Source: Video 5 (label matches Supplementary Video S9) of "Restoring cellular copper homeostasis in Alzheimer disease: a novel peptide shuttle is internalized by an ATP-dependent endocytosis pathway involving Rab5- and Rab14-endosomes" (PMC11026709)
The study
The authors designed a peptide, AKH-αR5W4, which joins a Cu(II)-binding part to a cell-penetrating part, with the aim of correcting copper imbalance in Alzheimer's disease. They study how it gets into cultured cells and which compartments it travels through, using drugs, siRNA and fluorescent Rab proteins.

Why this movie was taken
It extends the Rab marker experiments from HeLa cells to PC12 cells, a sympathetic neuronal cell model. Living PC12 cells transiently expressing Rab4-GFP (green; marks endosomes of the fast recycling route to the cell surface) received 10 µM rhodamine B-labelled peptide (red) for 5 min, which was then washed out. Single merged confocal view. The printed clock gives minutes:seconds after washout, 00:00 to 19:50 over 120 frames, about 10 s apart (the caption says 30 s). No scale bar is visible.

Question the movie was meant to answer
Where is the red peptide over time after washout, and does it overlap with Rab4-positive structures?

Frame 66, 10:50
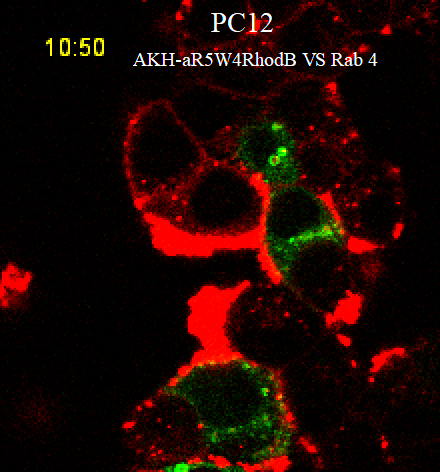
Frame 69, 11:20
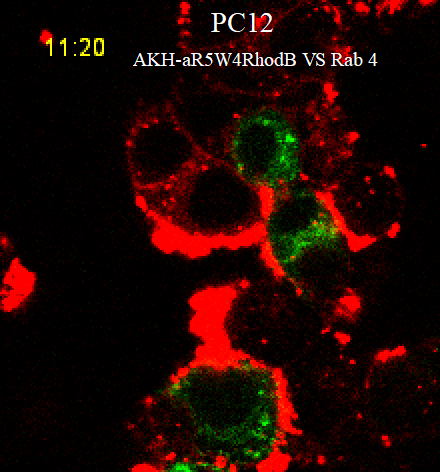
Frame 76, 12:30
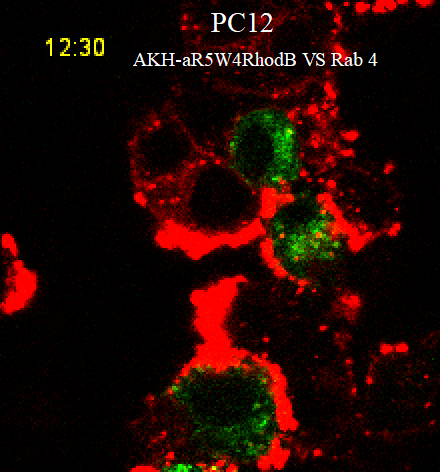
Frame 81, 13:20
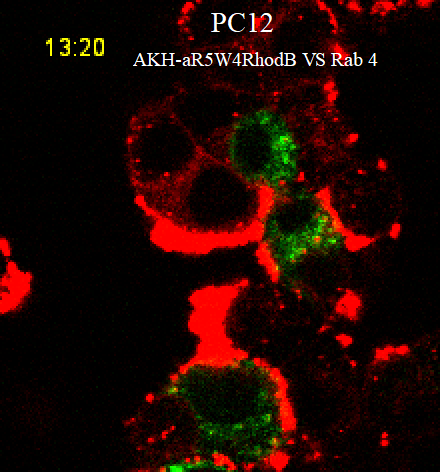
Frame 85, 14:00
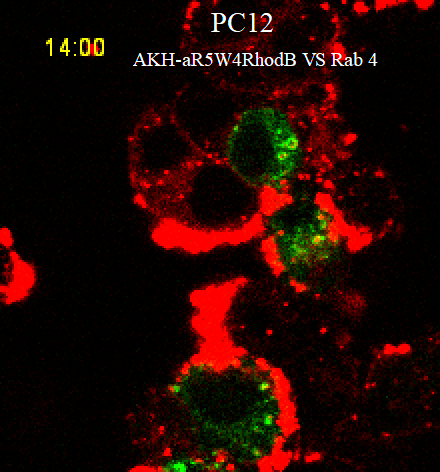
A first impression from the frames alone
Peptide appears enclosed by Rab4-rimmed endosomes, repeatedly and for minutes. Frames show rings of Rab4 with peptide signal at the centre at 10:50 and 12:10. Mixed signal is then continuous from 14:00 to the end, with peptide centres again around 15:10, 16:20, 17:50, 19:00 and 19:30. The site is away from the thick deposits, and the arrangement survives several focal changes. Equally bright Rab4 early in the movie had almost no peptide signal, so GFP leakage does not explain it. Rab4 is known to cycle membrane back to the surface quickly, so cargo visible for minutes in large Rab4 vesicles would be unexpected if it were returned promptly. That it is retained there, rather than continually replaced, is inference.

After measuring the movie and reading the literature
Peptide collects in Rab4 compartments of one cell
In one PC12 cell the red copper-carrying peptide builds up over 20 minutes on Rab4-marked compartments, and in a minority of detections it sits inside a Rab4 ring about a micrometre wide, which looks like ordinary swallowed cargo in an endosome and does not show that the peptide is held back from recycling.

The tests that retention and true enclosure need (depth stacks, surface quenching, pulse-chase, endogenous Rab4, peptide-free Rab4-GFP cells) do not exist in this material. What follows is from one cell in one plane.

In the uppermost Rab4 cell, peptide builds up on Rab4. Red on the brightest Rab4 pixels rises from about 15 to 56 over 20 minutes, while red in the remaining Rab4 cytoplasm stays below about 18. Some of that Rab4 forms rings roughly a micrometre wide with compact red inside, seen with the channels separated at 10:50, 14:00, 15:00-15:10, 19:00 and 19:30. Rings chosen from green alone carry red at their centres late (71 centre, 52 rim, 27 outside), but not early and not when red is taken from other times.

Several measurements narrow this. Only 39% of 71 late ring detections are clearly filled, and these are a few structures counted repeatedly. With a looser ring threshold only 20% are filled and the median centre is below the rim. Starting from red spots, ring-like green is no commoner than at matched positions, and the channels are offset by about one pixel. Many spots lie at the edges of Rab4 blobs. The first reader's timing is also off: red on Rab4 appears intermittently from frame 18, a red-centred blob is present at 05:40, the 12:10 example is not a clean ring, and early Rab4 was dimmer, not equally bright.

The ring pattern did not repeat in the other Rab4 cells of this movie or in any of four other movies tested, though ordinary overlap is visible in several.

The likeliest explanation is endocytosed peptide accumulating in large Rab4 endosomes. GFP-Rab4 overexpression is reported to enlarge such endosomes in neurons; that it did so here is inference. Minutes-long presence is not surprising either: the source plots HeLa Rab4 overlap at about 14% after 20 minutes. Linked spots last up to about 7 minutes, but swapped identities, or continual resupply from the coated cell surface, would look the same. The authors could not remove surface stain to test recycling.

The source reports the overlap and prints this field at 0, 10 and 20 minutes, its arrow on another cell. What remains new is a small detail: in one cell, some Rab4 surrounds the peptide in the image plane.

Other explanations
The first three concern different questions, so their odds do not sum.
1. Persistence by continual replacement rather than retention: about 60%. For: surface deposits remain throughout. Against: nothing here; no chase or quenching.
2. Apparent enclosure from spots above, below or beside Rab4 rings, helped by the one-pixel channel offset: about 25%. For: spots at rims, red-first test, focus shifts. Against: repeated central peaks late, none early or in the time-shifted null.
3. Maturing or mixed Rab4/Rab5/Rab14 or degradative compartment: cannot be separated with one marker.
4. GFP leak: about 3%. Rab4 pixels at 117-154 early carry red of only 15-21. Peptide-free control missing.
5. Chance rings in noise: about 7%; time-shifted red gives no central peak, but loose-threshold rings are mostly unfilled.
6. Cluster moving into focus: contributes in part; Rab4 brightens about 1.7-fold, red on Rab4 about 3.6-fold.

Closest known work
Nearest: PMC11026709 (source, opened): same peptide, marker and field; overlap reported. Left as new: only that in one cell some Rab4 signal forms rings around the peptide.
PMC2808209 (opened in passages): GFP-Rab4 overexpression enlarges Rab4 endosomes in hippocampal neurons; transferrin as endocytic cargo in HeLa with GFP-Rab4. Different cargo and cell; lumenal peptide not addressed in those passages.
PMC9184739 (searched for Rab4/Rab11/recycling only): Tat-conjugated quantum dots; no Rab4 passage found.
PMC10323252, PMC3383995 (abstracts only): Rab4 in fast recycling; Rab14 after Rab5 and Rab4.
Other searches gave no closer match.

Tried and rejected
Red-first ring test: no excess over a biased null; counted against. Ring finder at threshold 15: median centre below rim; counted against. First radial profiles: empty centre values and peripheral peptide included; replaced by interpolated sampling. Channel registration: one-pixel offset in x, not corrected. First PC12 Rab7 measurement: contaminated by on-screen text; redone with titles masked. Linked tracks as proof of retention: rejected, since identities can swap.

